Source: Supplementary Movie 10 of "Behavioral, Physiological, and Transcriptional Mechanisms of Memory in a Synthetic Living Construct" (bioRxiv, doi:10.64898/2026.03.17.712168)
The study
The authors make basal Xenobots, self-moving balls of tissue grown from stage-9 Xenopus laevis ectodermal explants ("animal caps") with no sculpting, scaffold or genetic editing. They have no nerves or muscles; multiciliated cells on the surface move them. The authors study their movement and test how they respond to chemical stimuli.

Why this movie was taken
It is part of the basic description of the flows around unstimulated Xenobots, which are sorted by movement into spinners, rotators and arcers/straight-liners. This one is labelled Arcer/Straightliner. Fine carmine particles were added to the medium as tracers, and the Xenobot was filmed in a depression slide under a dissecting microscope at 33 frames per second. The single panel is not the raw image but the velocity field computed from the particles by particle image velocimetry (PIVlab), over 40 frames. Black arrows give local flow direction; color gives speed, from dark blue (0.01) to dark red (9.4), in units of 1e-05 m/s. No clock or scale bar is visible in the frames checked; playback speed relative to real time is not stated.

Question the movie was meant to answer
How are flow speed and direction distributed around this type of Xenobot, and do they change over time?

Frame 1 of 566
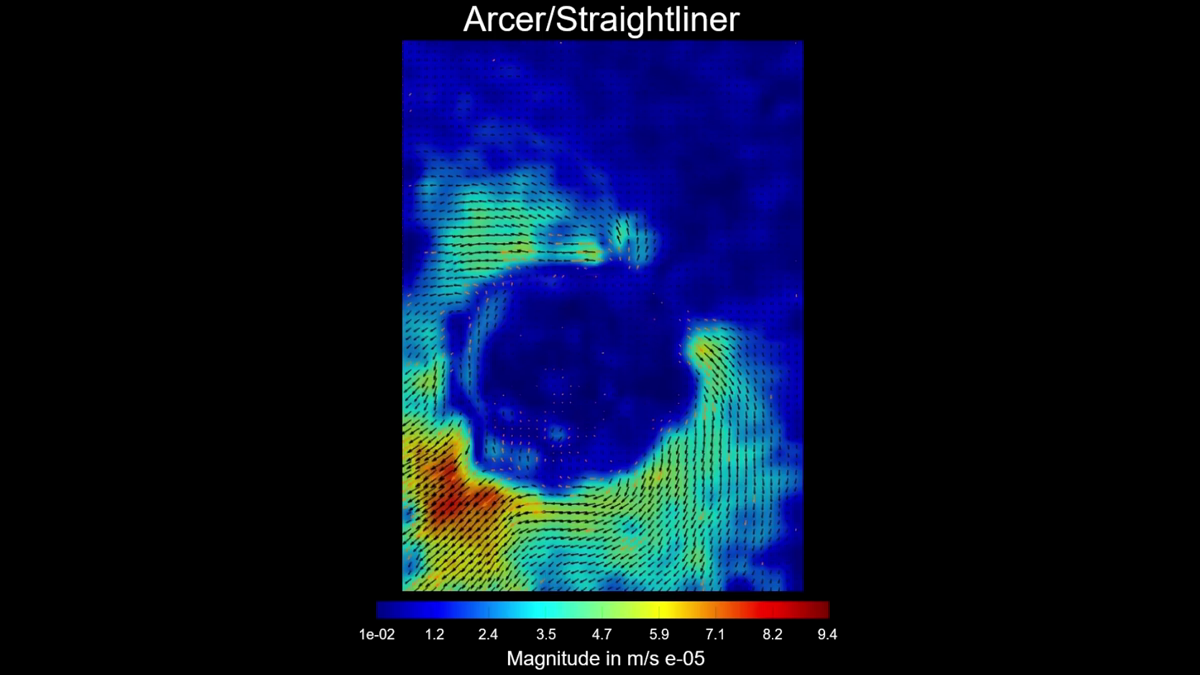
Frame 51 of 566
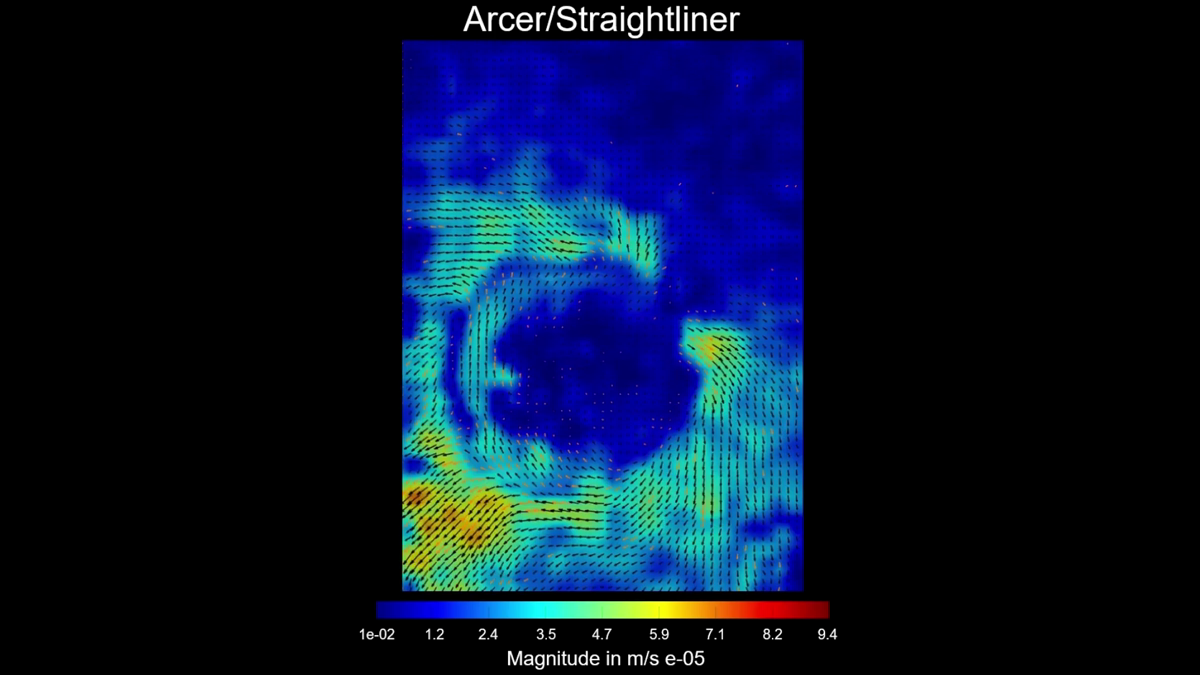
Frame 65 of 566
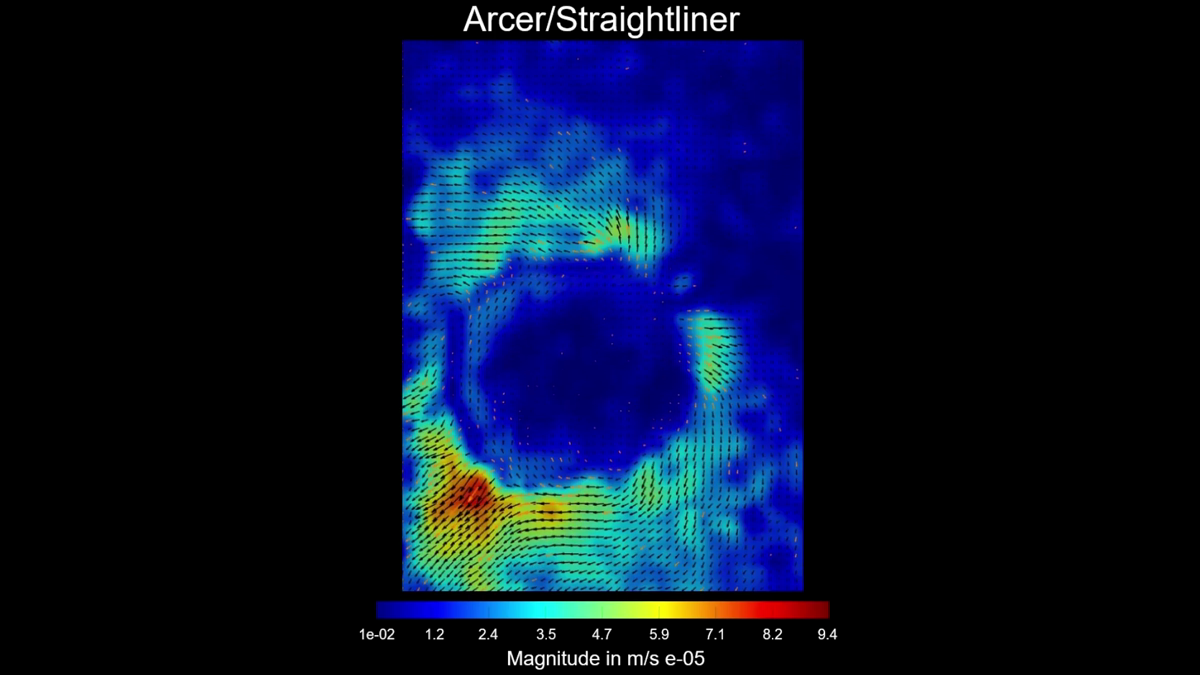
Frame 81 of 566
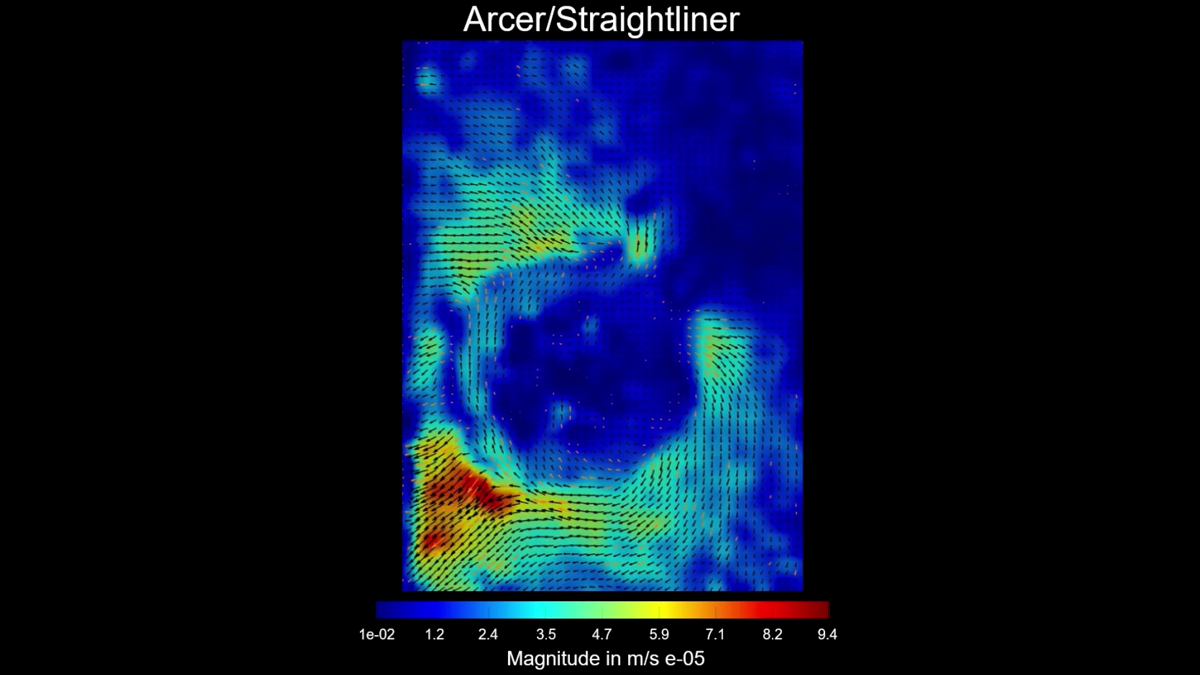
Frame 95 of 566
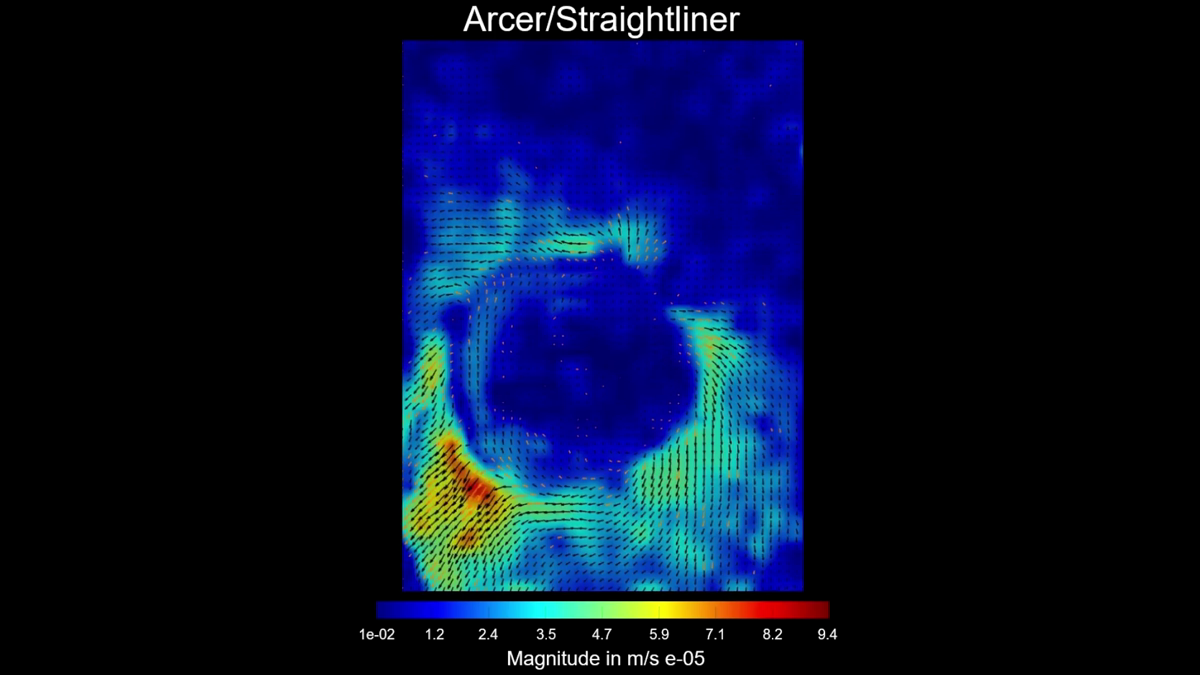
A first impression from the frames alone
Surface pumping has one axis, with a source pole almost opposite a sink pole. Seen: in every field both streams begin at the two edges of one quiet sector, run away from it and meet at one outflow. By eye the outflow lies almost diametrically opposite the middle of the quiet sector. Established: a continuous tangential direction field on a sphere must have defects with total index +2, and one source plus one sink is the simplest polar arrangement. Inference: the explant may have settled into a single tissue-wide polarity axis without the embryo's body axis, with the quiet sector as a diverging, sparsely ciliated or inactive pole. What sets this axis in an unsculpted animal cap is not explained by the background.

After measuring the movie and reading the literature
One-jet Xenobot: still water faces the jet
Around one filmed Xenobot, water leaves as a single jet roughly opposite a still patch, and both turn with the body, but the authors already describe this layout and the film cannot show that the still patch is the "source" pole of a tissue-wide polarity axis.

The question is whether this Xenobot pumps water along one axis, from a quiet "source" pole to an opposite outflow. The decisive tests, a cilia map, a side view and a second arcer, are not available, so only the in-plane flow of one animal can be judged.

The layout is real. In 39 of 39 velocity fields of Movie 10 the slowest part of the rim lies at 35-50 deg and the fastest at 220-250 deg, 187 +/- 11 deg apart. Movie 9 shows raw tracers around what looks like the same animal. My own velocimetry gives two opposed streams parting at a still gap and meeting at one jet, mostly 180-189 deg away, though 164-170 deg in the last window with looser thresholds. Tracers are as common in the still gap as at the jet and correlate normally, so it is unlikely to be a measurement hole. An injected-shift check was only rough.

The raw movie adds a test. The body turns 38 deg clockwise as it travels. The jet turns with it one for one, and the quiet sector nearly so, with slopes of -0.70 to -1.06 depending on settings. The pattern therefore belongs to this animal's tissue rather than to the dish, lighting or image frame.

The source-to-sink reading goes too far. In the lab frame water moves outward almost all round, at a net +0.55 to +0.59 px/frame in 6 of 6 windows. Water must be supplied from above or below, so the main inlet is unseen. Similar velocimetry easily finds inflow beside a rotator. One outline cannot show how many defects the rest of the surface has. The body also travels 38-51 deg to one side of the axis in 6 of 6 windows, which argues against the quiet sector being only the stagnation point ahead of a swimmer.

Why the sector is still is untested. Few or inactive cilia, and normal cilia beating in diverging directions, both fit. The authors state that ciliated cells are evenly spread, citing earlier work, which mildly favours the second.

The layout is absent in one spinner movie and two rotator movies. One Xenobot after embryo extract approaches it by eye. No independent unstimulated arcer was tested.

The paper already reports the core finding: a single major thrust with no flow opposite, marked in Figure 2D. Strain and flow are known to orient Xenopus skin cilia. What remains new is the angles, co-rotation, off-axis travel and net outward flow, from one animal. I score it low: confirmed, already described, with an untested polarity explanation.

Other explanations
1. Sparse or inactive ciliation in the quiet sector (about 0.35). For: sharp edges, near-zero speed. Against: the paper says ciliated cells are evenly distributed, citing earlier work, and no-flow regions occur under ATP while individual cilia still beat. Untested in this animal.
2. Diverging or cancelling beat directions with normal ciliation (about 0.45). For: tangential flow reverses across the sector. Against: nothing direct; flow alone cannot separate it from 1.
3. Front stagnation of a swimmer as sole cause (about 0.15). For: the quiet sector is on the leading half of the body, and body motion implies some relative inflow there. Against: it is 38-51 deg off the travel direction in 6 of 6 windows.
4. PIV dropout, missing tracer or display scaling (about 0.03). Against: normal correlation peaks and spot density, raw tracks. The injected-shift test was only rough.
5. Chamber or background current (about 0.03). Against: co-rotation with the body.
6. A section through a three-dimensional pattern with its inlet above or below (about 0.6, compatible with 1 or 2). For: net outward radial flow in 6 of 6 windows. Untested: no side view.

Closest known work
Nearest: the source preprint (passages read). Same: one thrust with no flow opposite. Left as new: angles, co-rotation with the body, off-axis travel and net outward in-plane flow, all from one animal.
PMC9680496 (passages read), review: strain and flow orient Xenopus skin cilia, and tracheal cultures self-organise direction. Possible routes to an axis; no Xenobots.
PMC10811512, Anthrobots (passages read): self-assembled ciliated spheroids, some with polarised cilia coverage, related to movement type. Differs: human airway cells, cilia coverage rather than flow poles.
PMC12467051, AggreBots (passages read): engineered inactive-cilia modules alter paths. Differs: imposed, not self-formed.
PMC12015265, basal Xenobots (passages read): rotational to linear/arcing change after vibration; no flow axis in the passages seen.
Abstract only: PMC12928585 (polarity model without global cues) and PMC5055393 (Wnt orients polarity in Xenopus ectoderm).

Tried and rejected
PIV dropout or tracer shortage: rejected mainly on correlation peaks and spot density. My injected-shift test was weaker than first written, because the patch probably overlapped the moving rim. Chamber-fixed flow: rejected by co-rotation. Simple front stagnation: disfavoured by the off-axis travel.
Went against the reading: second slow dip at 150-155 deg; extra sign changes in 2 of 6 windows at 22 px; 164-170 deg separation in the last window at looser thresholds; slope down to -0.70. The rotator, which should differ, gave only 2 tangential sign changes at 22 px (4 at 35 px), so that count does not discriminate; its automatic mask was partial and I rely on its vector map.
No paper mapping cilia polarity over a whole Xenobot was found in the searches made, which cover open-licence titles and abstracts only.

